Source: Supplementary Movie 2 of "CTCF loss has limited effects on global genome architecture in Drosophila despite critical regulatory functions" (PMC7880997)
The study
The authors genetically remove CTCF, a DNA-binding protein, from Drosophila and examine genome folding, gene expression and, in whole animals, in which tissues CTCF is needed.

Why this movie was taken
It belongs to the tissue-specific knock-out tests. The animals are CTCF knock-out mutants carrying a CTCF rescue transgene flanked by FRT sites. Flp recombinase, driven by worniu-Gal4, cuts the transgene out in neural stem cells, so CTCF is removed there while other tissues are meant to keep it. The mothers supplied normal CTCF. Several adults that emerged from the pupal case are filmed together in a single panel. There is no fluorescent marker: the flies appear as dark shapes on a bright background. The clock at lower left runs from 0 to 15.494 s over 146 frames (about 0.11 s apart if evenly spaced). The scale bar at lower right is 1 mm.

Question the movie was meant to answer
How do adult flies that lack CTCF in neural stem cells look, move and behave?

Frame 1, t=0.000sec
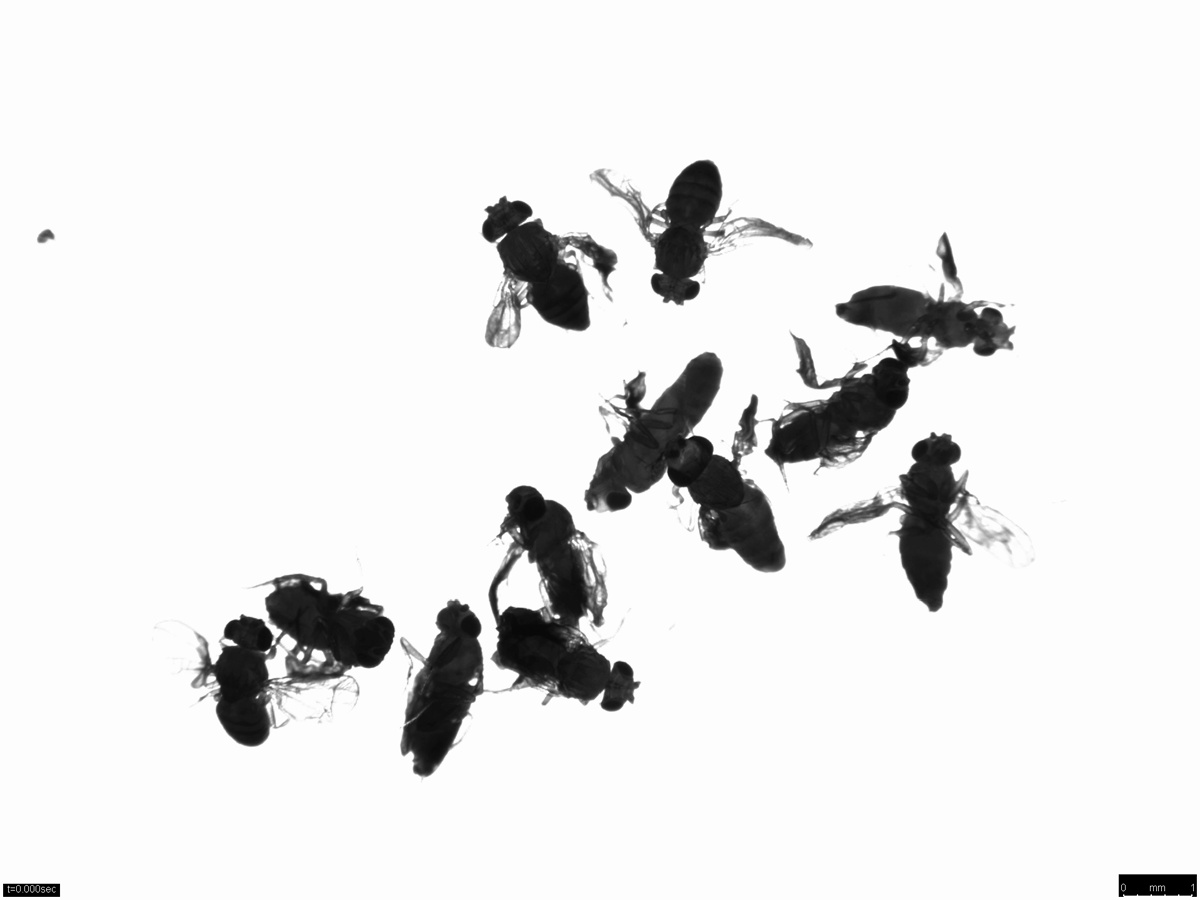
These adult flies test whether a nervous system built without its own CTCF supply can run a body. Neuroblasts, the neural stem cells, divide to produce the neurons and most glia of the brain and ventral nerve cord. Once Flp excises the rescue transgene in a neuroblast, its later progeny inherit the loss, and leftover CTCF protein dilutes away. Maternal CTCF probably covers much of early embryonic neurogenesis, so later-born neurons should be hit hardest. Muscle, cuticle and wing epithelium should keep CTCF, so defects there would point back to neural control.

About a dozen flies have formed heads, eyes, segmented abdomens, legs and wings, so body patterning is largely intact. Their wings, however, are mostly shrivelled, pleated or twisted, with only a few partly opened, clearer blades. In normal flies, neurons release the hormone bursicon after emergence, and abdominal contraction and air swallowing drive haemolymph into the wings. Failure of this neural programme is a likely explanation, though very recent emergence or wings stuck to wet surfaces could look similar.

Several flies lie on their sides or backs, some touching neighbours, rather than standing, which suggests poor postural control. One still cannot distinguish paralysis, weakness or anaesthesia; the coming seconds will show whether their legs move and can right them.

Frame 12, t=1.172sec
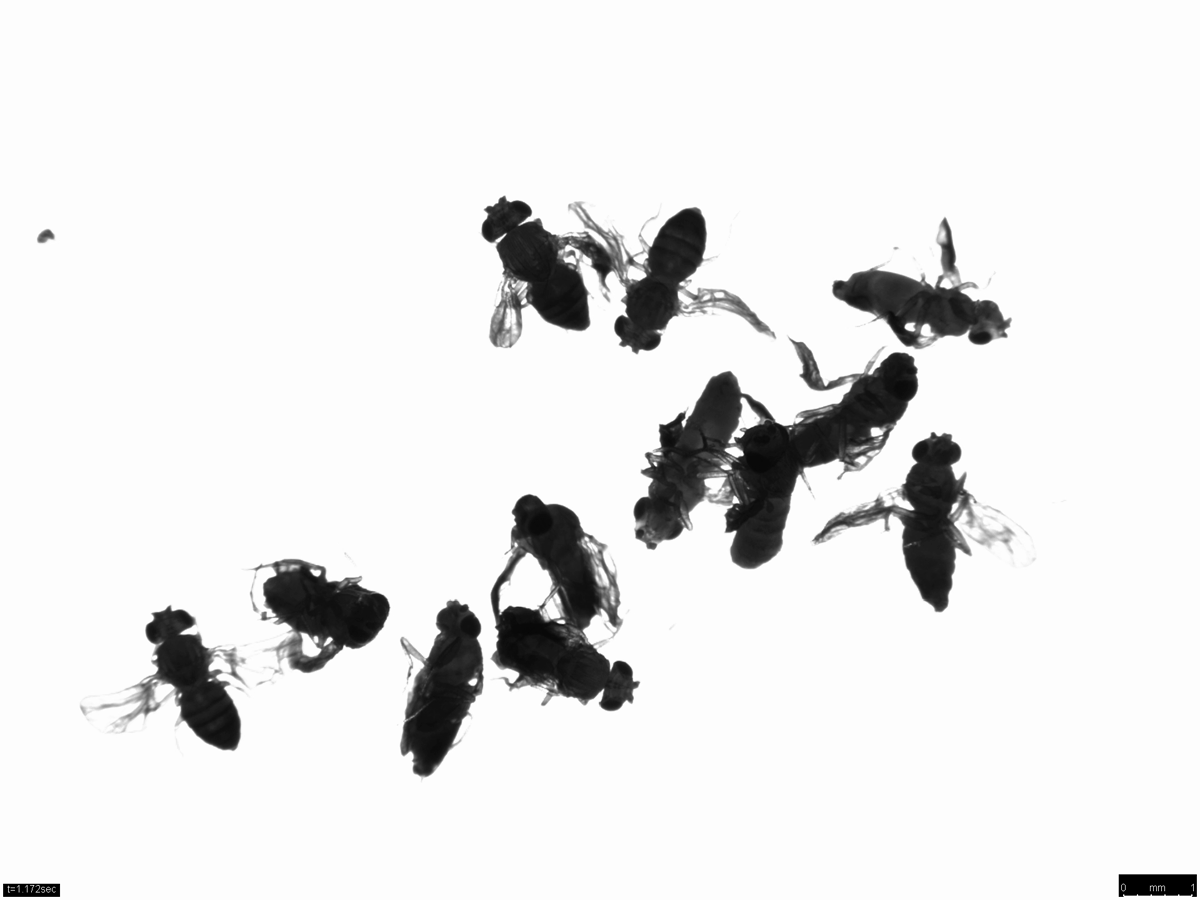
These flies are not paralysed: within about a second several generate leg or body movements, so at least some motor neurons drive working muscle. In other work, most adult leg motor neurons are born from larval neuroblasts, so some late-born neurons probably function here, unless they escaped excision or kept enough CTCF.

The control of that force looks poor. One upright fly advances head-first by less than half a body length, in short shifts. Another, beside a fallen neighbour, lurches sideways and pivots late in the interval, its wings splaying. In the central pair, the fallen fly rolls and spreads its legs without getting upright, while its partner swings round against a third fly. This suggests faulty sensory feedback or interleg coordination, though pushing by neighbours or recovery from anaesthesia could contribute.

Others, including the fly at the top left of the group and the touching pair below, barely move, so activity varies between animals.

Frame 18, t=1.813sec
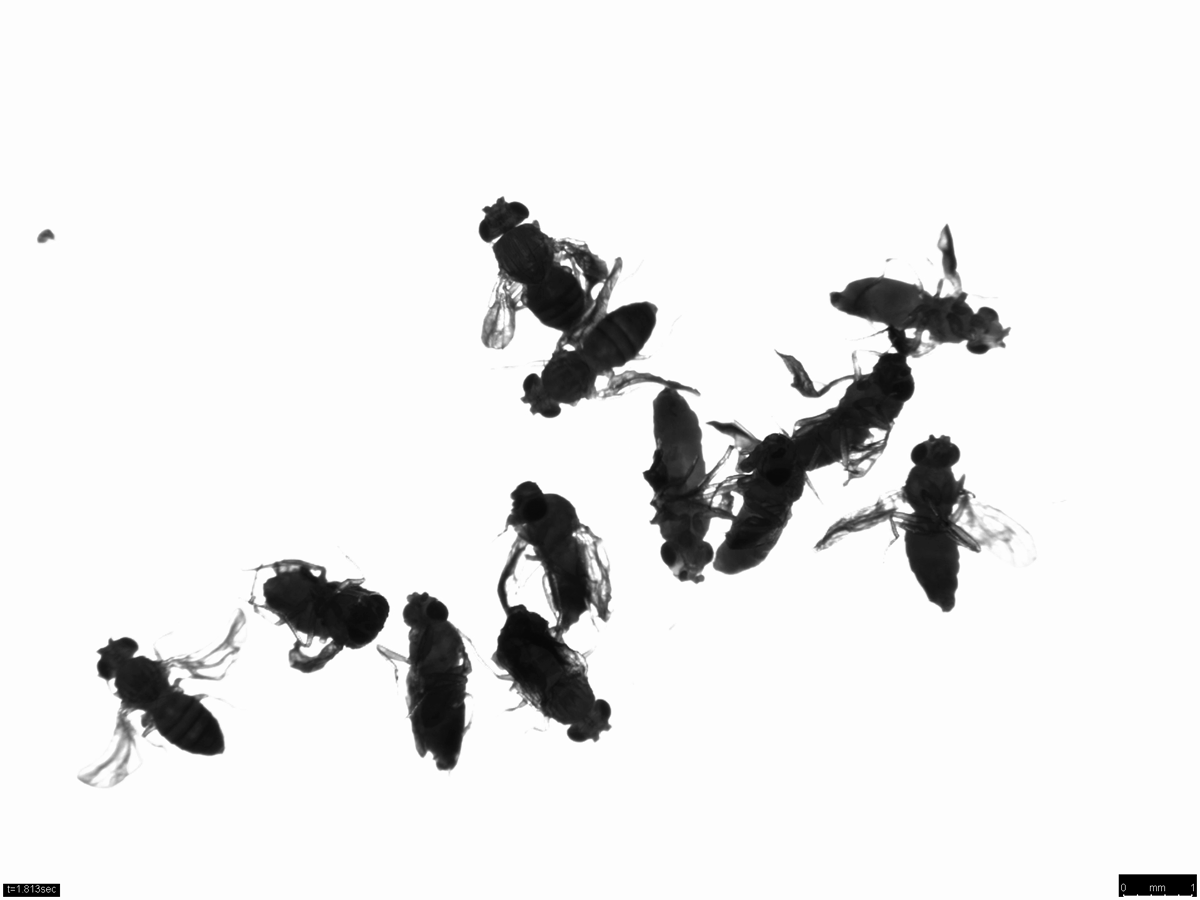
At least one of these flies can link its leg movements into real walking. The upright fly near the top of the group travels head-first about three-quarters of a body length in 0.64 s, curving to its right, advancing in every frame and reaching about 4 mm/s late in the interval, so its ventral nerve cord can sustain propulsion. That softens my earlier reading of poor force control, for this animal at least. In normal flies, thoracic circuits alternate the legs in tripods, but the individual steps are not resolved here.

Others turn without getting far. The fly at the far left pivots abruptly and its deformed wings swing out, while the lower fly of the touching pair, nearly still before and back-up, swings its head round late in the interval. The fallen central fly flexes its legs against its partner and both rotate. It stays on its back, and the partner, which had its back up until then, tips onto its side in about 0.3 s: muscle force without righting in one, loss of stance in the other. Righting and standing both need gravity and contact signals coordinated with leg thrust, so that step probably fails, though crowding or residual anaesthesia could contribute.

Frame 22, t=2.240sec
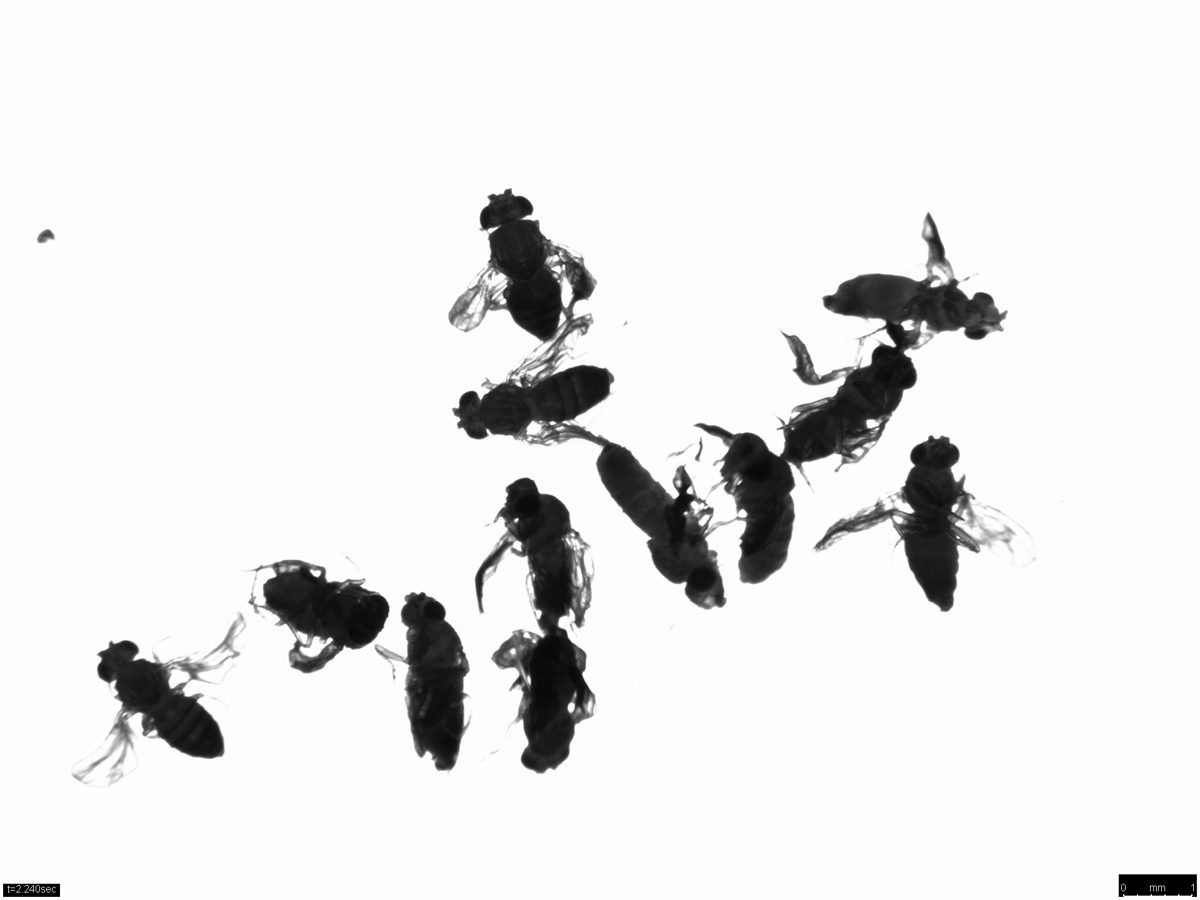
The walking fly near the top keeps its leg circuits engaged while turning farther to its right, but it covers only about half a body length in 0.43 s, roughly 2.5 mm/s and slower than just before. Healthy flies walked at about 7 to 45 mm/s in one study (PMC3545443). Its crumpled trailing wing stays against the fallen central fly's abdomen, and the two shift together, so the wing is probably snagged or stuck and towing a load. Slow progress therefore need not reflect weak motor drive alone.

The fallen fly rolls from its back onto its side, ending with one eye in profile, as its abdomen swings after the walker. Its legs also reach toward its former partner, which straightens and parts from it, so leg thrust and towing cannot be separated. It is still not upright.

The lower fly of the touching pair swings its body, fastest late in the interval, and splays its wings without walking away. This vigorous movement probably reflects strong but poorly directed motor output. Several others, including the rightmost fly, barely move.

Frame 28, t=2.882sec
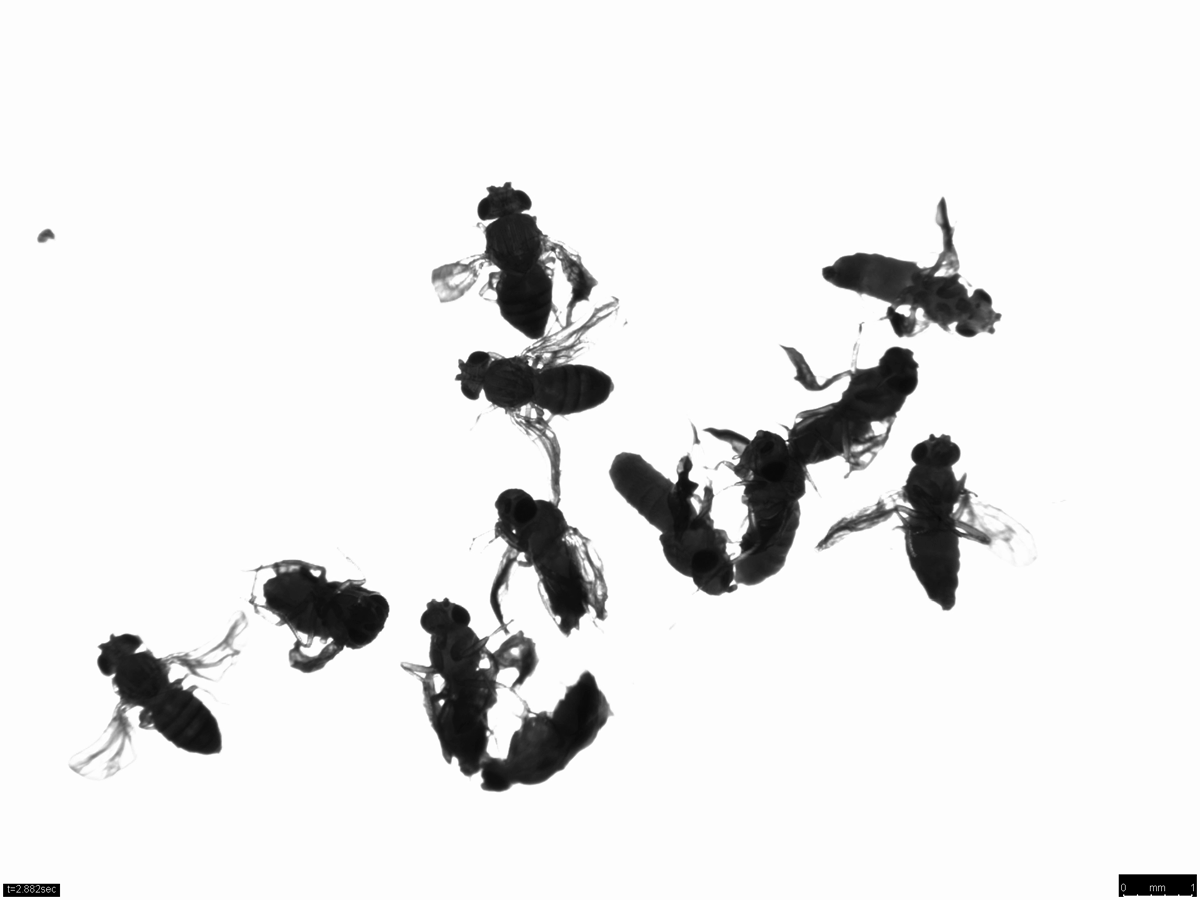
Freed from its load, the walker does not speed up. Its crumpled wing slips off the fallen fly's abdomen early in the interval, so it was snagged rather than firmly glued, yet the walker only pivots farther to its right with almost no forward travel. Towing therefore cannot be the whole reason for slow progress. Its leg circuits may simply have paused, or the wing, now lying against another fly's head, may hinder it again.

The fallen central fly swings free, then rotates back toward its former partner and presses its head against it, still on its side.

The lower fly of the touching pair loses its footing. It had kept its back up until about the start of this interval, but within roughly 0.2 s it topples onto its side, one eye in profile and legs in the air, so standing fails here as well as righting. The fly to its left then rolls until both eyes show, drops back onto its side about 0.1 s later, and rolls again with its legs spread. Its muscles can turn the body, but the roll is not stabilised. Leg sensory neurons arise in the leg discs, not from neuroblasts, so poor central use of their signals is a better guess than missing sensors. The toppled fly swings and bends against this neighbour, so mutual pulling may contribute. The rightmost fly stays still.

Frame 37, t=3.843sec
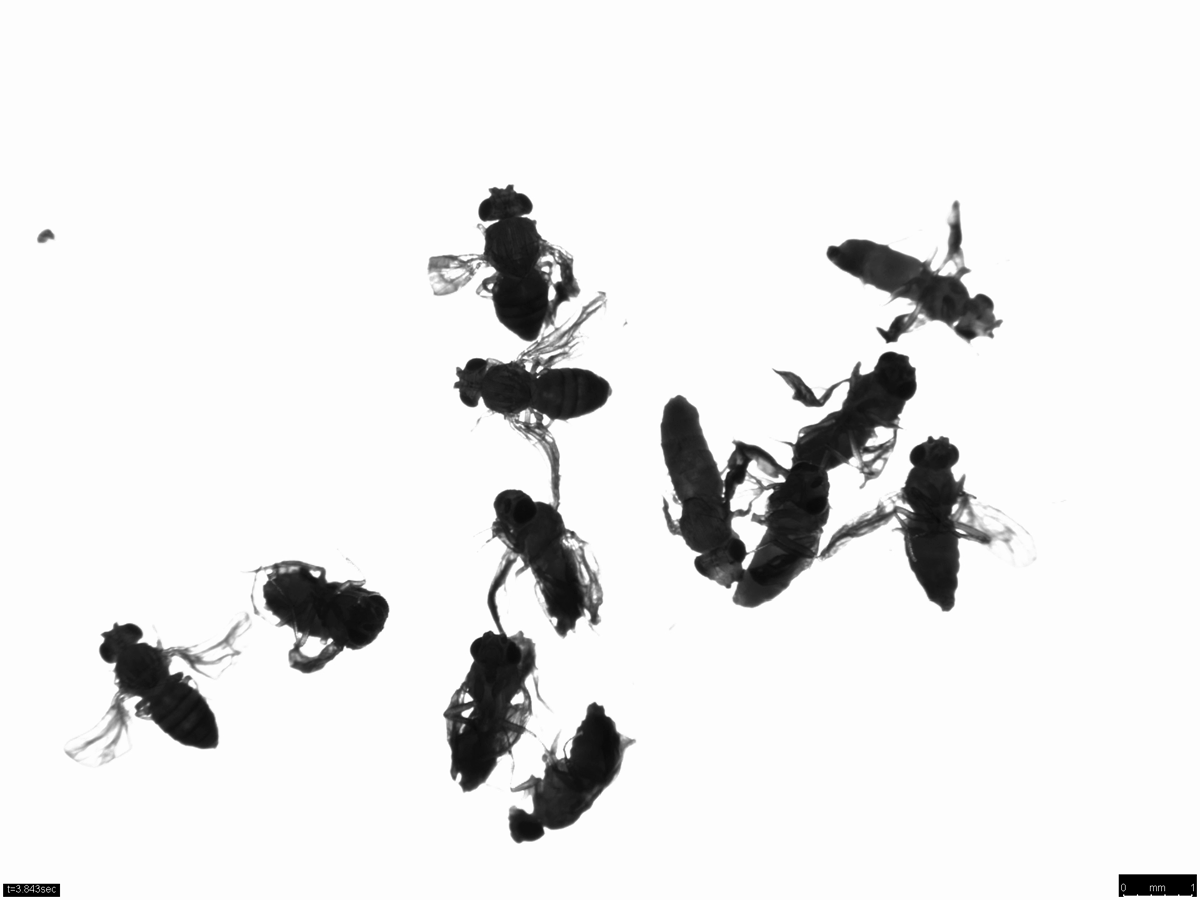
The central fly comes close to righting, though it may not have done the work itself. For most of the interval its legs reach into its partner's as it pivots around its head, which stays near the partner's abdomen tip, by roughly 25 degrees in all. Then, about 0.3 s before the end, it rolls in a single 0.1 s step from its side until its thoracic back and part of both eyes show, and it holds that tilt. The partner is displaced in the same step, so their legs are probably entangled and stored tension may have levered the fly over. Neither fly's own motor output can be isolated here, and no walking follows.

In the lower pair, the left fly holds its legs across its upturned belly while its neighbour's legs bridge the gap. Then, in the last 0.2 s, both shift by roughly half a millimetre, and the left fly tips partly toward its side. Bursts of force without recovery again fit poor sensorimotor coordination in this pair, though residual anaesthesia remains possible.

The walker has stopped, and its wing still lies against the next fly's head. With no visible strain against it, a pause in its locomotor drive now seems more likely than renewed snagging.

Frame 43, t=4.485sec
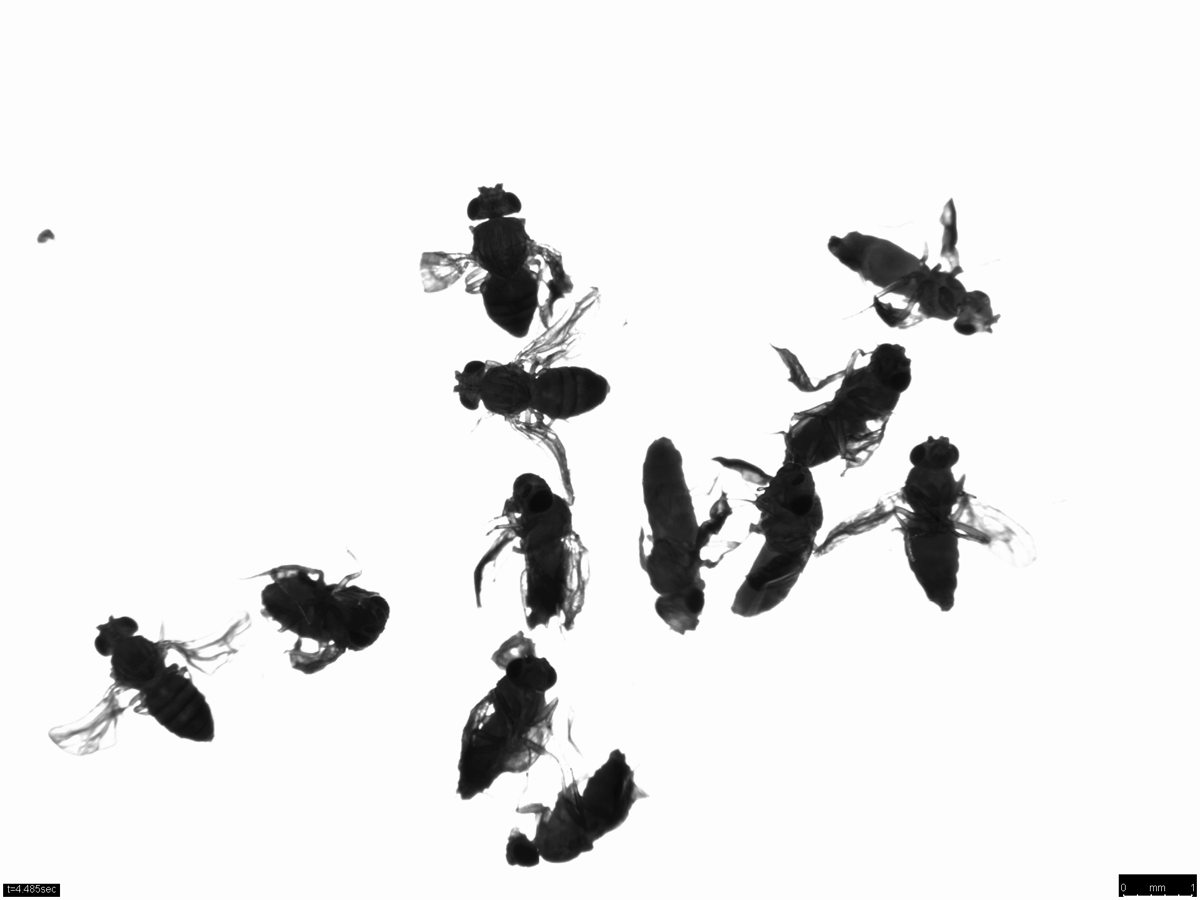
Mechanical coupling between the central flies comes apart here, and the central fly keeps its half-righted posture without using it. Its head briefly presses against its partner's abdomen tip, then the fly swings away by roughly 20 degrees in a single 0.1 s step. Thin leg contacts still seem to bridge the pair until the fly turns partly back and its legs pull clear. Throughout, its thoracic back faces up and both eyes partly show, yet it does not step away. Entanglement alone therefore probably does not explain why it fails to stand fully and walk, although it has been free too briefly to settle this.

The fly left of the lower pair pivots about its abdomen with its legs still bunched over its belly, while its neighbour rocks back and forth. In the last 0.1 s, the fly just above them straightens abruptly. Its own hooked, crumpled appendage lifts away from that lower fly's head, which moves off a loose curled fragment lying beneath it. A leg thrust or elastic release could produce this jump.

The walker's body stays put even as this straightening fly bends its trailing wing, which supports a locomotor pause. The rightmost fly remains motionless.

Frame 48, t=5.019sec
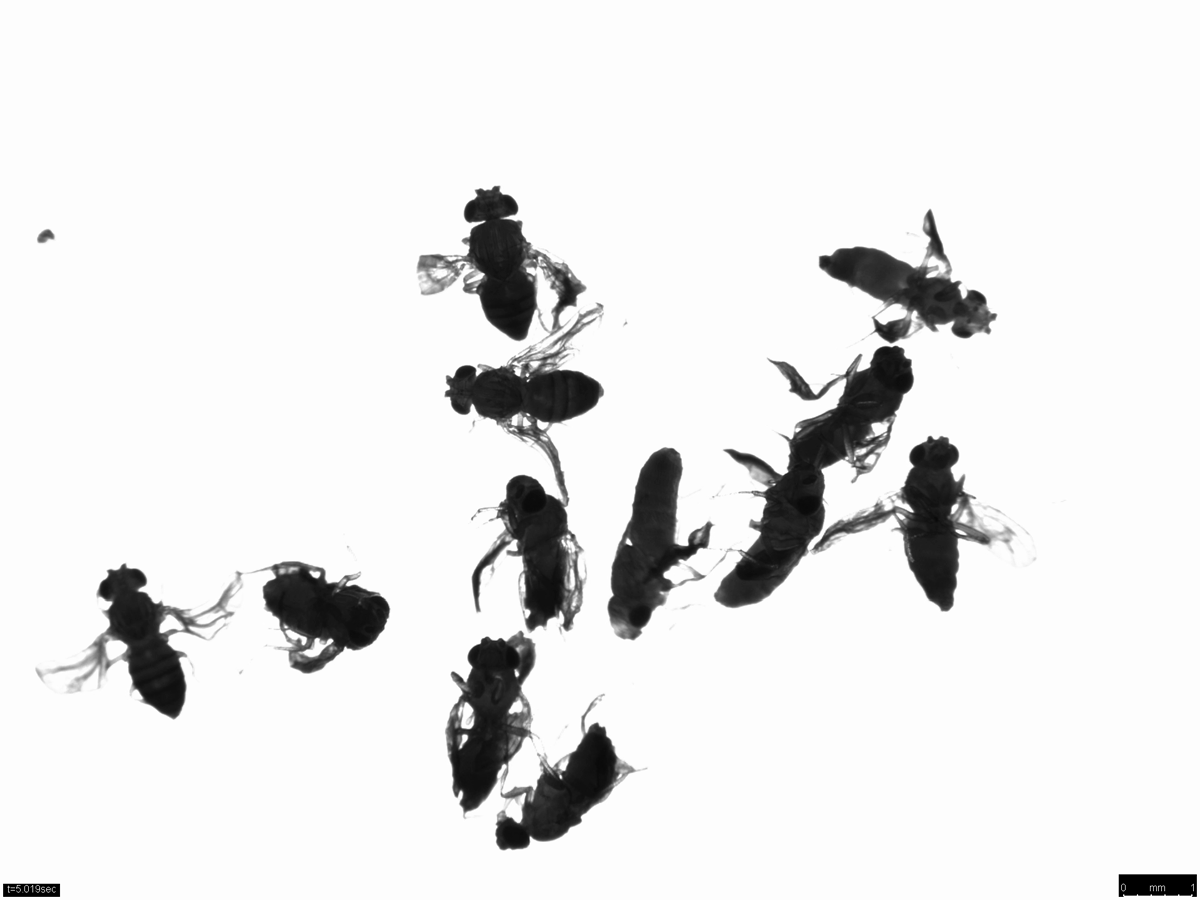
The central fly loses its half-righted posture. It swings back and forth about its head, and with one swing of roughly 30 degrees in 0.1 s, near 4.9 s, it drops back onto its side, one eye in profile. It had kept its back up for about 1.3 s without walking. Its legs bridge to its former partner again by mid-interval, so the earlier separation was brief and the partner may have helped to tip it. Such fast reversals fit bursts of poorly stabilised leg thrust, perhaps with elastic recoil from the contact.

In the lower pair, the left fly rolls to show both eyes, turns partly back onto its side, then rolls over again with its legs across its belly. Its neighbour jerks so fast in one frame that its outline smears, and lies on its side with its legs showing before and after, so strong thrust again brings no change of posture.

The far-left fly does better: it moves head-first about 0.6 mm while turning right by roughly 20 degrees, in a burst over the first 0.2 s and another at the end. The walker only creeps forward about 0.1 mm, so its locomotor drive remains low.

